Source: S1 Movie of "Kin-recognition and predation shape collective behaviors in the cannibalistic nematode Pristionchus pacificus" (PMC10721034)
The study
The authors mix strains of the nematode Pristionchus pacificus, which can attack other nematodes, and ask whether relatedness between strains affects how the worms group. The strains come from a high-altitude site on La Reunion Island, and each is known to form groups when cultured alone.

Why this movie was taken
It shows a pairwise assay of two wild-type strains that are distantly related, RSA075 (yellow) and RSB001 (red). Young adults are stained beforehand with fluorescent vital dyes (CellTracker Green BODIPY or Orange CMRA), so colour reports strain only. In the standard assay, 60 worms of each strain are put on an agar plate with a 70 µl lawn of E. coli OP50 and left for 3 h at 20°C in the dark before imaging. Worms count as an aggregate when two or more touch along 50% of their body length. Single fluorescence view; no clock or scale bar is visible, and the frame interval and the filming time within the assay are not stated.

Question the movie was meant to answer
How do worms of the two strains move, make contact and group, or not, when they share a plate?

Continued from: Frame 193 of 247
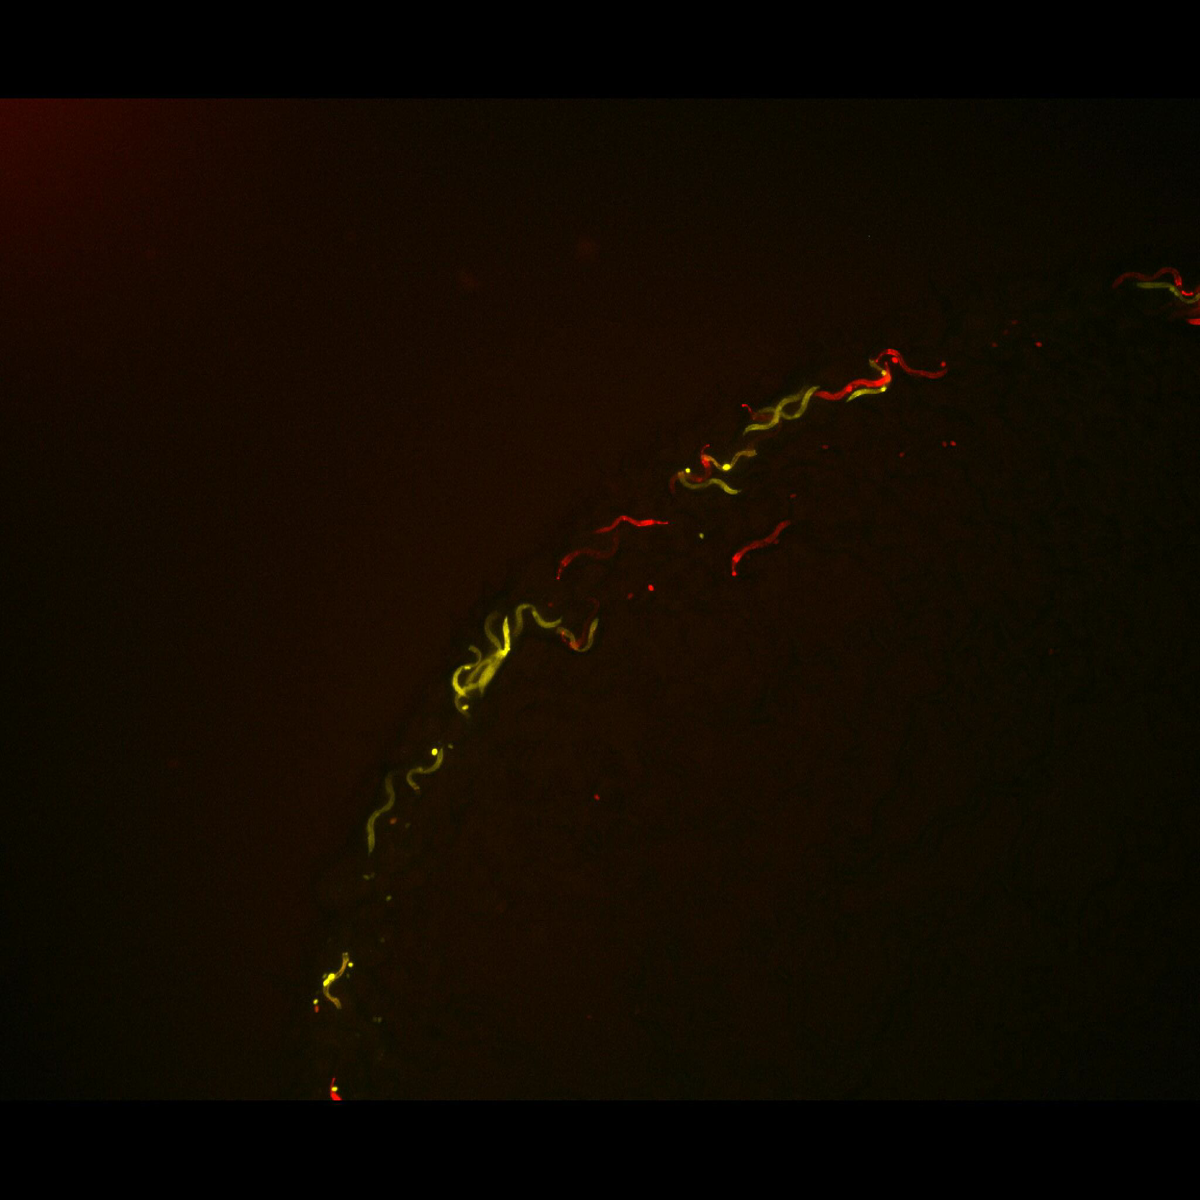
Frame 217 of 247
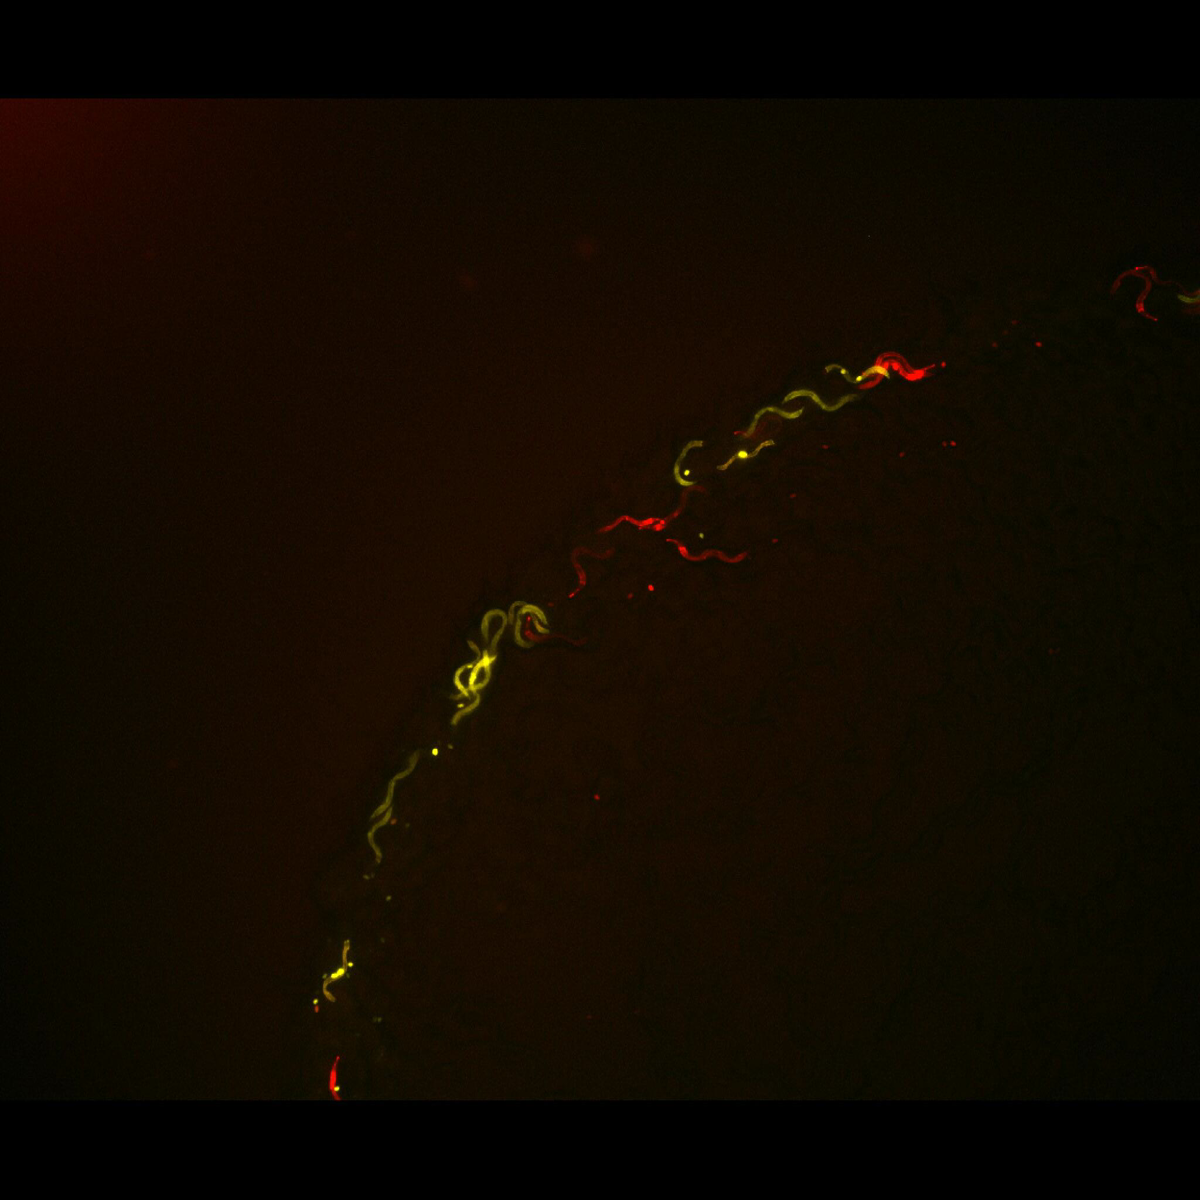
Several RSB001 leave or loosen mixed contacts and meet their own strain, making this one of the clearer spells of local sorting, though tolerance persists. Mid-arc, a dim RSB001 slides steadily out along an RSA075's flank, crosses a short gap and overlaps the end of a bright RSB001 late in the interval. The lone RSB001 inside the lawn turns and comes close to the same spot. The RSA075 left behind move apart, so losing a non-kin neighbour does not bring them together.

Toward the RSB001-rich end, two RSB001 fold tightly together as the RSA075 beside them shifts to end contact, while an RSA075 farther along slides off a dim RSB001 toward the view's edge. Near the RSA075 knot, however, an RSA075 draws back toward kin and stays curled around one end of its RSB001 partner. Two isolated RSA075 also slide into partial overlap. Without visible recoil, weak kin attraction or chance meetings in a narrow feeding zone both fit.

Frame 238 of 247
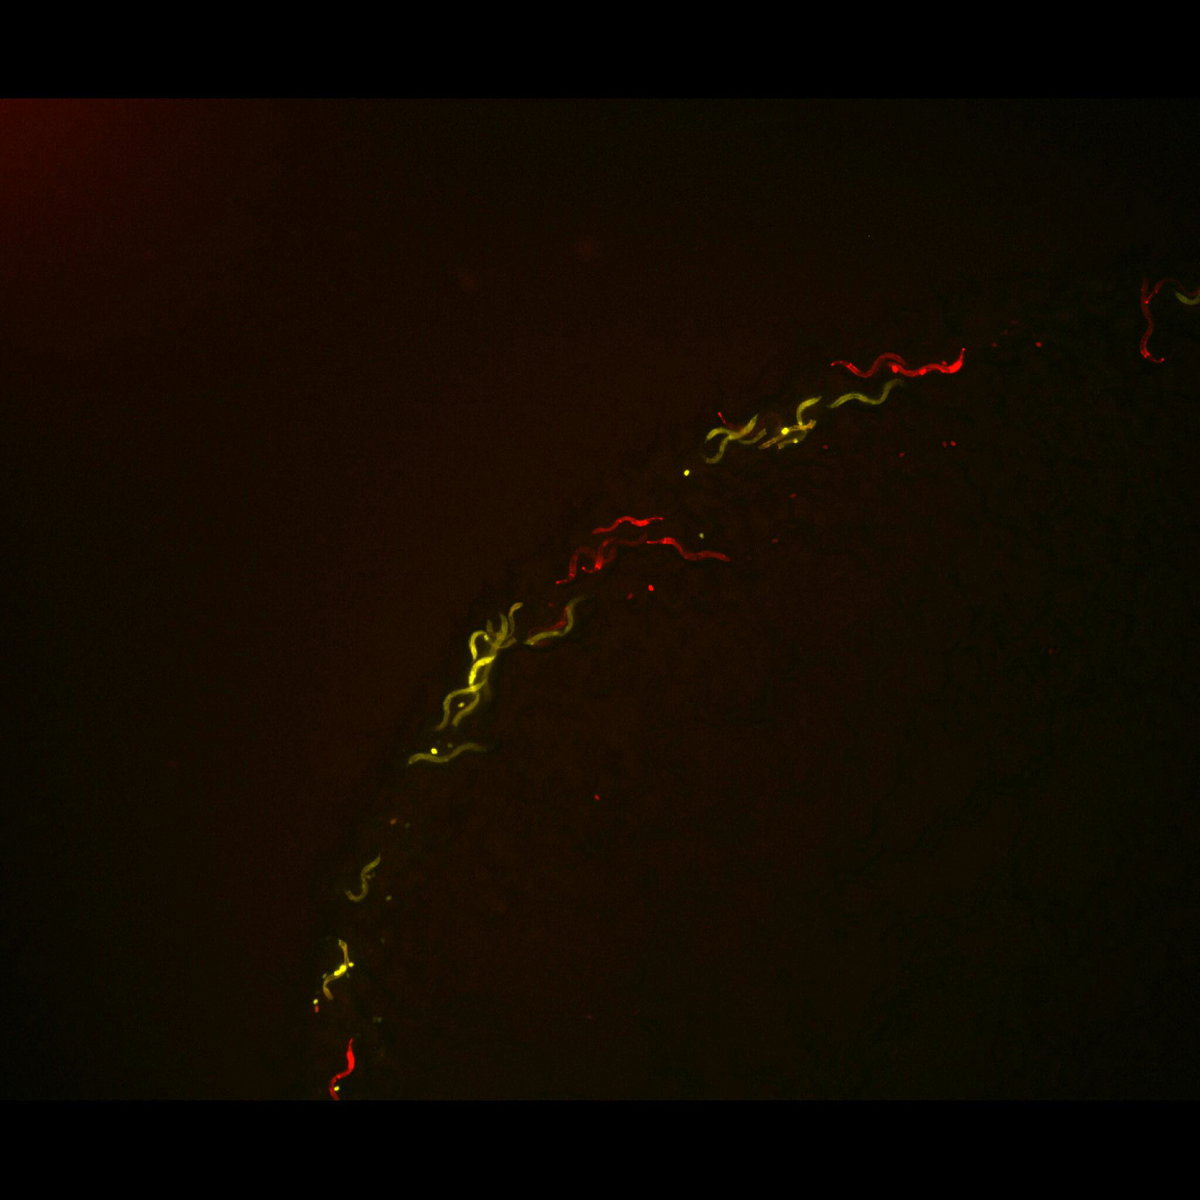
Local sorting by strain strengthens mid-arc as RSB001 slide together, yet mixed contacts survive on both sides of them. The dim RSB001 that had left an RSA075 flank keeps gliding past the bright RSB001 until it overlaps another dim member of its strain. The lone RSB001 stays at their end, so a loose RSB001 chain forms.

Toward the RSB001-rich end, an RSA075 curls beside two folded RSB001, then slides back among its kin as the RSB001 stretch out. A second RSA075 extends toward those RSB001 without clear overlap. The curled RSA075 on the other side joins its kin early, but a dim RSB001 remains tucked inside that group.

Near the knot, an RSA075 uncurls away from kin and settles along its RSB001 partner, probably meeting the 50% criterion. The two isolated RSA075 separate early. Kin attraction may be contributing, but this pairing still supports tolerance during grazing.

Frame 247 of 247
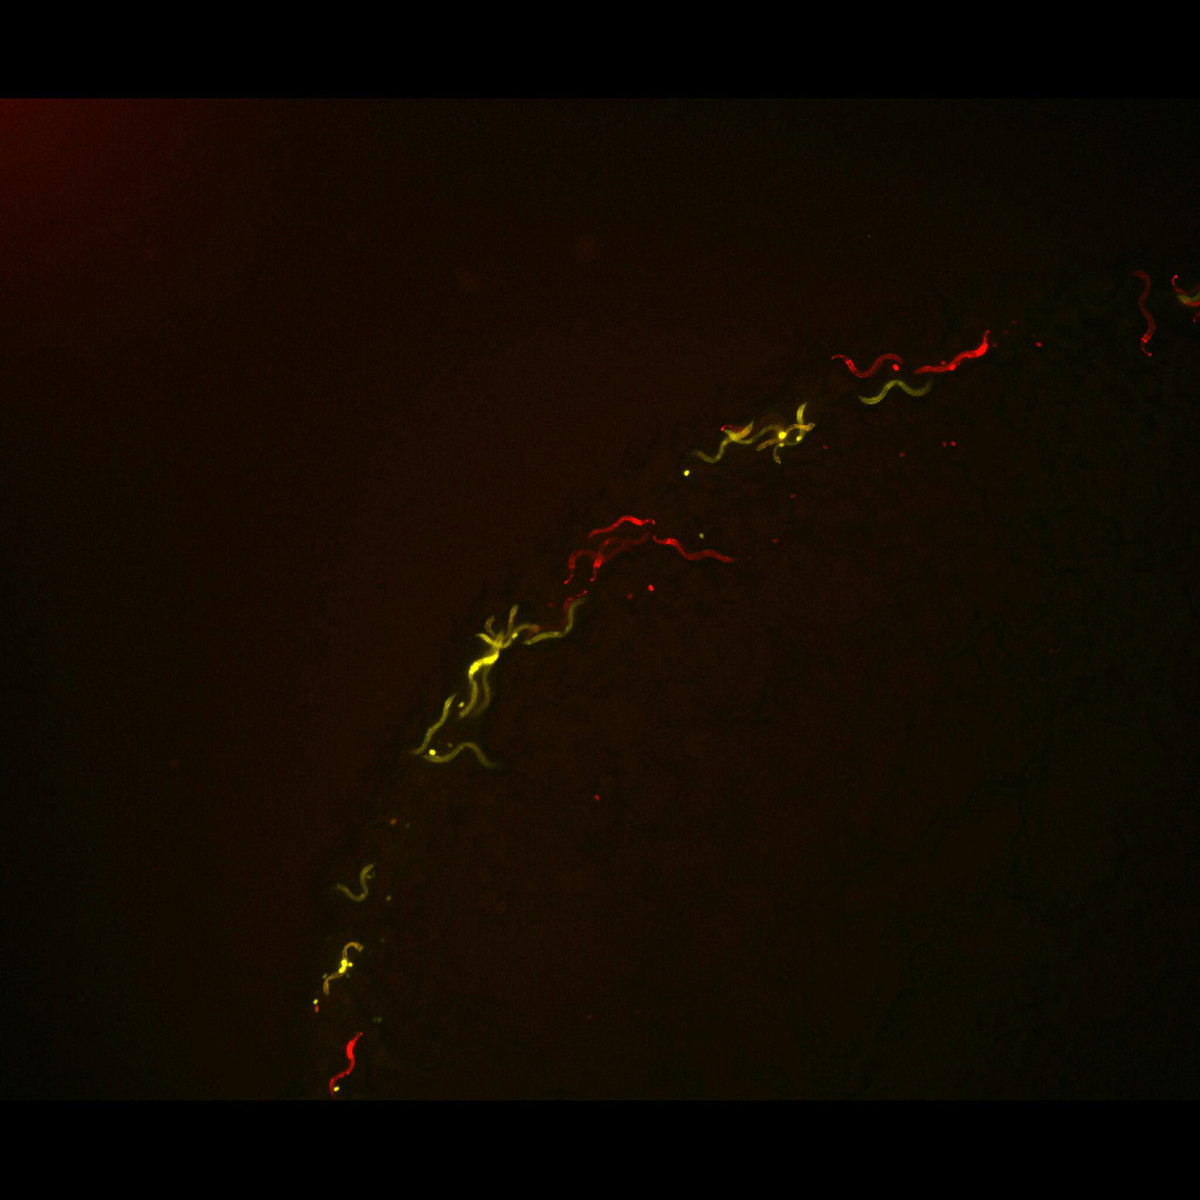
Both strains end the movie still dwelling at the probable lawn edge, in partly sorted runs that touch at their borders. Near the knot, the dim RSB001 slides forward along its RSA075 partner and its leading end briefly meets a member of the RSB001 chain, which then draws back and stays close. Most of the dim worm's body still lies along RSA075 at the end, so this flank contact lasts right at the border between the strains. A knot member also reaches out to touch that pair at its other end, while another slides out to meet an outlying RSA075, so kin links lengthen without tight packing.

Sorting remains incomplete. Toward the RSB001-rich end, RSA075 glides away from its kin and alongside two RSB001, without clear overlap, as those RSB001 part late. An RSB001 also enters the view against an RSA075.

Through these sampled moments, contacts form and dissolve without sustained flight. Feeding confinement and tolerance explain much of this; weak kin attraction may add to it, but needs aggregate counts from replicate assays.

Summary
Young adults of both strains dwell along one narrow arc, probably the thick OP50 edge, where feeding and perhaps low oxygen hold them. Each moves by short slides, bends and reversals, so neighbours meet repeatedly without long travel. At frame 1 the strains share the arc unevenly, with RSA075 prevailing at one end and RSB001 at the other. By frames 40–49 RSA075 flank a long-lived RSB001 mid-arc. That group opens into a looser mixed chain by frame 95, and its last RSA075 partner leaves RSB001 at about frames 156–158. RSA075 form a tight knot by frame 155, which loosens by frame 173, when another RSB001 lies stretched between RSA075. Contact between strains is highest at about frames 166–208, when roughly a fifth of the visible RSB001 body area lies against RSA075; after about frame 210 RSB001 slide out and meet their own strain, and the share falls to 2–5%, close to the starting level. By frame 247 an RSB001 chain sits between two mostly RSA075 groups, with one RSB001 still along an RSA075 at the border. Groups persist as members change. One RSB001 backs quickly out of RSA075 contact at about frames 190–193 but stops against other RSA075, and no sustained flight is seen.

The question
The movie answers this partly. Worms of both strains crawl the same strip, touch, slide along one another and usually part slowly. They do form mixed groups, some probably meeting the 50% criterion (frames 40–59 and 173), so distant relatedness does not prevent contact. Same-strain groups also form and dissolve, and separation by strain is clearer at the end (frames 217–247) than mid-movie. Since contact between strains was about as low at the start, this looks like a rise and fall rather than steady sorting. Weak kin attraction, avoidance of non-kin, uneven starting positions or chance could all contribute. The paper's other movie of these strains shows a probable bite making a worm leave its group only briefly, so short avoidance could pass as ordinary turnover here. One field with few worms and no same-strain control cannot show whether mixing is rarer than expected; that needs aggregate counts across replicates.

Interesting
First, both strains stay at the border while one RSB001 lingers just inside it. Oxygen regulates bordering in RSB001 [PMC5730589], so a shared oxygen or food preference could create crowding without social attraction. I am fairly sure of the confinement, but not its cause here; lowering oxygen or using lawns of even thickness while scoring mixed groups would show whether contact between strains survives without it.

Second, one RSB001 stays within about one body length of its starting place through the whole movie, while RSA075 partners come and go until about frame 158 and other RSB001 gather on it later. Contact duration may depend on individual feeding state more than on strain. Confidence is low, since this is one worm; tracking individuals and comparing contact durations with pharyngeal pumping, in same-strain and mixed plates, would test it.

Third, small spots carrying either dye keep fixed positions, many along the arc, from frame 1 to frame 247. The paper's brightfield movie of the same two strains shows many egg-like ovals around worms at the lawn edge, so eggs are likely for at least some, with shed dye still possible. They would mark earlier occupancy and perhaps leave cues. Their immobility is clear, their identity not proven; hatching checks and tests of worm-conditioned lawns would help.

